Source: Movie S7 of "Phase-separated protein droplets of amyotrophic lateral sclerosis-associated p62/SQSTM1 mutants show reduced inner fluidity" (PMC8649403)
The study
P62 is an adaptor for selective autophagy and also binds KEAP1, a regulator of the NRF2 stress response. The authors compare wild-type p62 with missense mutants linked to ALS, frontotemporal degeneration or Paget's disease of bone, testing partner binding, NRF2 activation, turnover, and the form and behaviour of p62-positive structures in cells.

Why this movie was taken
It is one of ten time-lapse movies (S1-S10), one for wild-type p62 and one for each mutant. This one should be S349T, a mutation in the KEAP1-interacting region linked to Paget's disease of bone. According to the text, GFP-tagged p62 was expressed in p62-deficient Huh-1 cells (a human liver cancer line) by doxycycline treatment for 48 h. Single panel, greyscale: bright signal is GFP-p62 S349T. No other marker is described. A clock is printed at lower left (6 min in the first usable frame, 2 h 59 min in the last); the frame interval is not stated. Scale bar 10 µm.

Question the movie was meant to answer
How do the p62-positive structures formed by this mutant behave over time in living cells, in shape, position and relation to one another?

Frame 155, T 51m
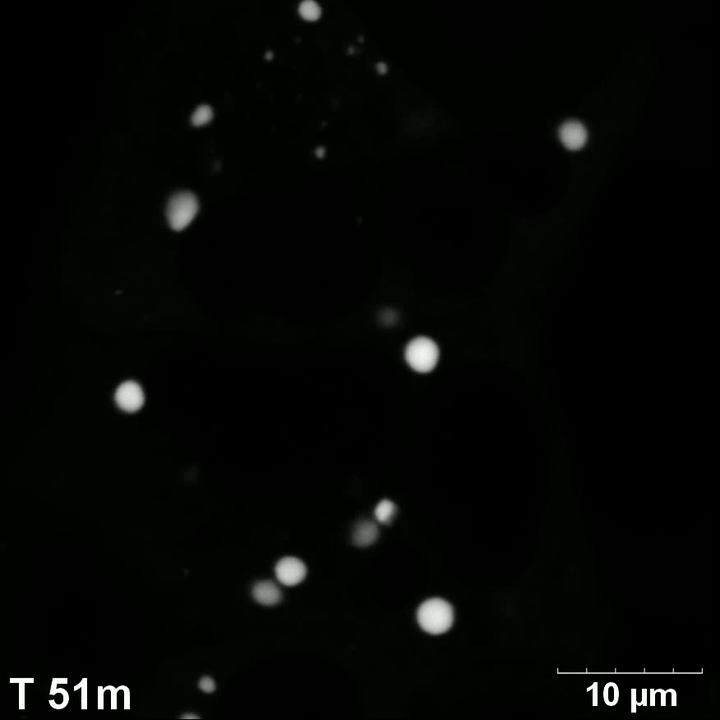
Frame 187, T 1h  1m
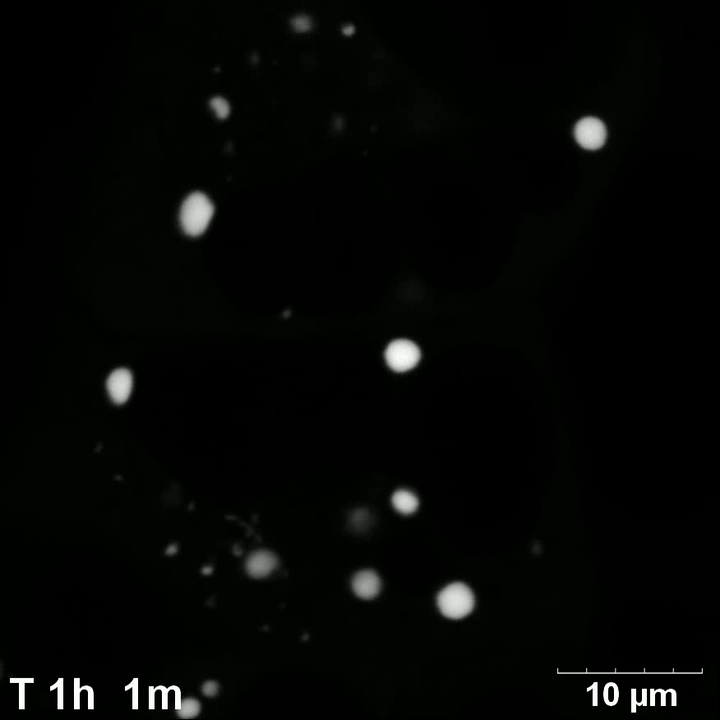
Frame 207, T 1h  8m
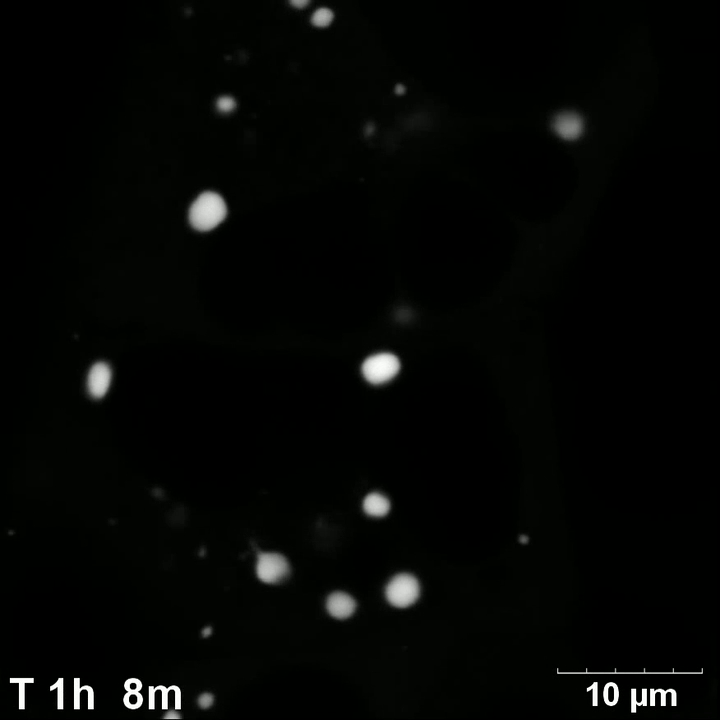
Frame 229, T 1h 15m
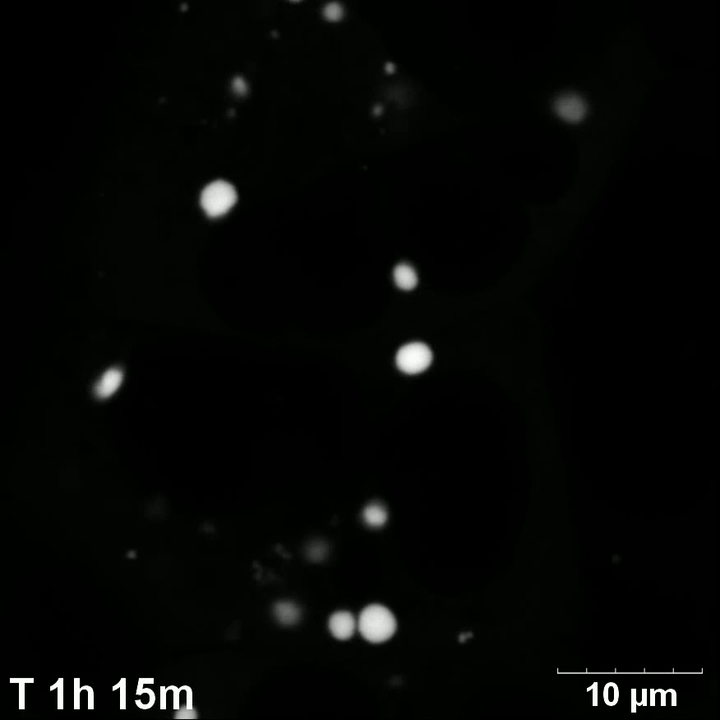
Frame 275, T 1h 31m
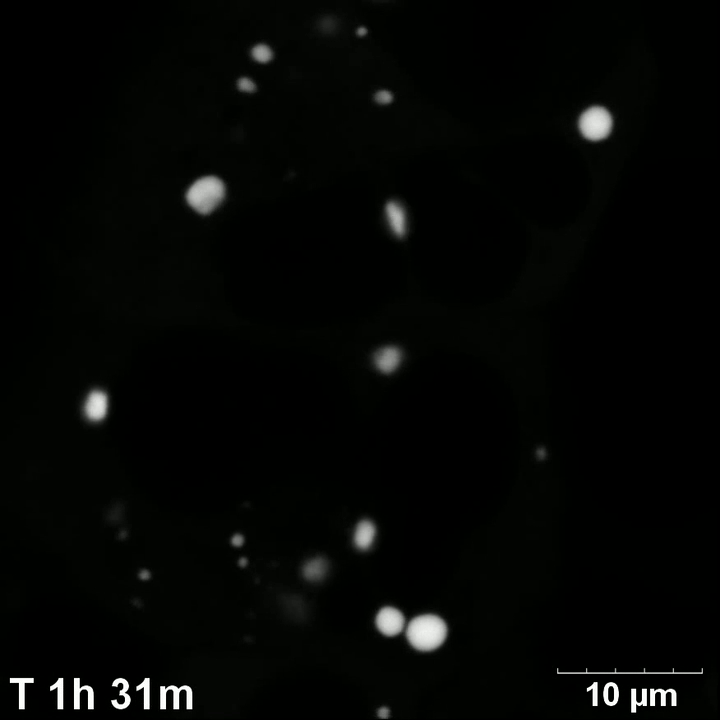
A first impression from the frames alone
One S349T body meets partner after partner without fusing, while those partners fuse with other bodies. Seen: the smaller body (about 2 µm) comes from the left pair of 41-51 min, whose members touched or overlapped and then parted. It then stays next to the large body from about 1h12m to 2h59m, sometimes flattened against it. At about 2h25m-2h36m it also sits between the large body and the fused body without visibly joining either. Its former partner fuses with a different body at 1h42m-1h47m, and the large body apparently fuses with a third body at 2h57m-2h59m. The two right-pair members of 41-51 min failed with each other, yet each later merged with someone else. Inference: these bodies are not globally stiff. Fusion depends on the pairing, and one body may carry its own barrier, such as a membrane wrap, a ubiquitin- or LC3-rich shell, or a different composition or age. The contact is like a stabilised emulsion: flattened, sliding and neckless. The identity swap at 51-55 min is ambiguous, but either assignment leaves the small body with an earlier failed contact.

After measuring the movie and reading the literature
Neighbouring p62 droplets often wait before merging
A small mutant p62 droplet lay next to a larger one for over an hour without merging, but a thin dark gap was always visible when both were in focus, and a similar wait occurred in a cell with normal p62, so there is no sign that this one droplet resists fusion.

The tests that would settle this cannot be run here: there is no z-stack, no membrane, LC3 or ubiquitin marker, and only one S349T cell has this group of droplets.

The first reader saw a small S349T droplet that met several partners without fusing while they fused with others, and inferred a barrier on that droplet. The order of events is largely right. Frames are about 30 s apart. Tracking makes an identity swap at 51-55 min unlikely: the small body is the right member of the left pair. From about frame 215 it stays near the large body, with interruptions. Its former partner fuses with another body, and the large body starts fusing with a third at the end.

Contact is not shown. The gap was below 0.5 µm in 143 of 217 frames with both bodies bright (71.5 min) but never below 0.25 µm; the valley reached at most 0.55 of peak, against 0.92 for simulated touching discs. Only 1 of 3 partners was a long neighbour; the others were near for about 3 and 5 min, across a gap. Its ability to fuse was therefore not tested.

In the same cell 2 of 2 fusing pairs went from about 0.3 to below 0.1 µm in one step. Against my reading, the small body spent 17 frames below 0.3 µm without closing, so a layer at that interface remains possible (about 20%).

Waiting is not confined to S349T. Pairs stayed close without fusing with each other for 29 min in wild type, 16 min in L341V and 10 min in G351A: 3 of 3 movies measured, one movie per form, and none as long as this pair. In wild type one member then fused with a third body and the other fused later. Another wild-type pair closed over about 30 min, its last 0.26 µm taking about 5 min.

My reading, about 60%, is ordinary waiting of neighbouring droplets separated by unlabelled material. The seam and the waits are seen; what fills the gap and why it closes are untested. False gaps from a single plane are the main technical rival.

The source paper reports only that structures occasionally fuse; Fig. 6 plots shape, size and number. Fig. 7 and supplement pages were read as legends, not viewed. The nearest paper opened, PMC7782522, describes p62 gels in Huh-1 cells that occasionally fuse. My searches showed no gap-over-time traces in titles or abstracts; these would be a small descriptive addition.

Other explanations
1. A layer at the S-B interface (ER sheet, phagophore, filaments): about 20%. For: seam near 0.3-0.4 µm while the pair turns, and 17 frames below 0.3 µm without closing. Against: no marker; the gap opens past 1 µm at times.
2. Contact outside the imaged plane, or a false gap from geometry: about 10%. For: one plane, focus drift; by my estimate about 0.5 µm of offset could give a 0.25 µm gap. Against: the seam persists with both bright and at near-full diameter.
3. A barrier carried by body S (membrane wrap, ubiquitin/LC3 shell, age): about 8%. For: S did not fuse with any partner, and B fused with another body beside it. Against: 0 of 3 partners reached closed contact, so its fusion ability was not tested; the comparable wild-type body later fused.
4. Generally stiff S349T bodies: about 2%. Against: two mergers in the same cell.
Chance from few encounters cannot be separated from the best explanation with one cell.

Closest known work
Nearest opened: PMC7782522 (passages). GFP-p62 bodies in Huh-1 cells are gels that move and 'occasionally fuse'; autophagosomes form on them. Left as new here: gap-over-time traces for a waiting pair and two fusing pairs in one cell, a small descriptive addition.
PMC8649403 (source, opened): same movies, reports occasional fusion only.
PMC13270050 (passages): Ser403 phosphorylation makes p62 bodies gel-like with altered interfacial stiffness; no pairwise fusion measure in the passages found.
Not opened: PMC11788481 (abstract; simulated condensates that do not coalesce), PMC8758715 (title; interfacial protein clusters stabilise condensates), PMC10643672 (abstract; ATG9/ATG16L1 vesicles gather round p62 bodies, a possible content of the seam).

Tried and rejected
Identity swap: unlikely, steps smaller than separation. 'Touching or overlapping' and 'flattened contact' between S and B: not supported by the gap fit, checked on simulated discs and two real fusions.
A check's rows for L1-R1 and B-R2 were discarded because tracking in a check put R1 and R2 on one body; redone in a check. The wider contact scan returned nothing; rerun on crops. It renames tracks and splits S-B into three labels (17 + 10.5 + 55 = 82.5 min under the looser valley criterion, against 71.5 min by gap).
Wild-type closure was slower than in S7: 0.26 µm (frame 287), 0.14 (292), 0 (301), about 5 min, so I dropped the claim that pairs merge within a minute of near contact.
Saturation: 32-66 pixels per frame in S7, up to about 995 in S1, so wild-type gaps beside the brightest body are less certain.
Could not run: z-stacks, markers, many-cell statistics.

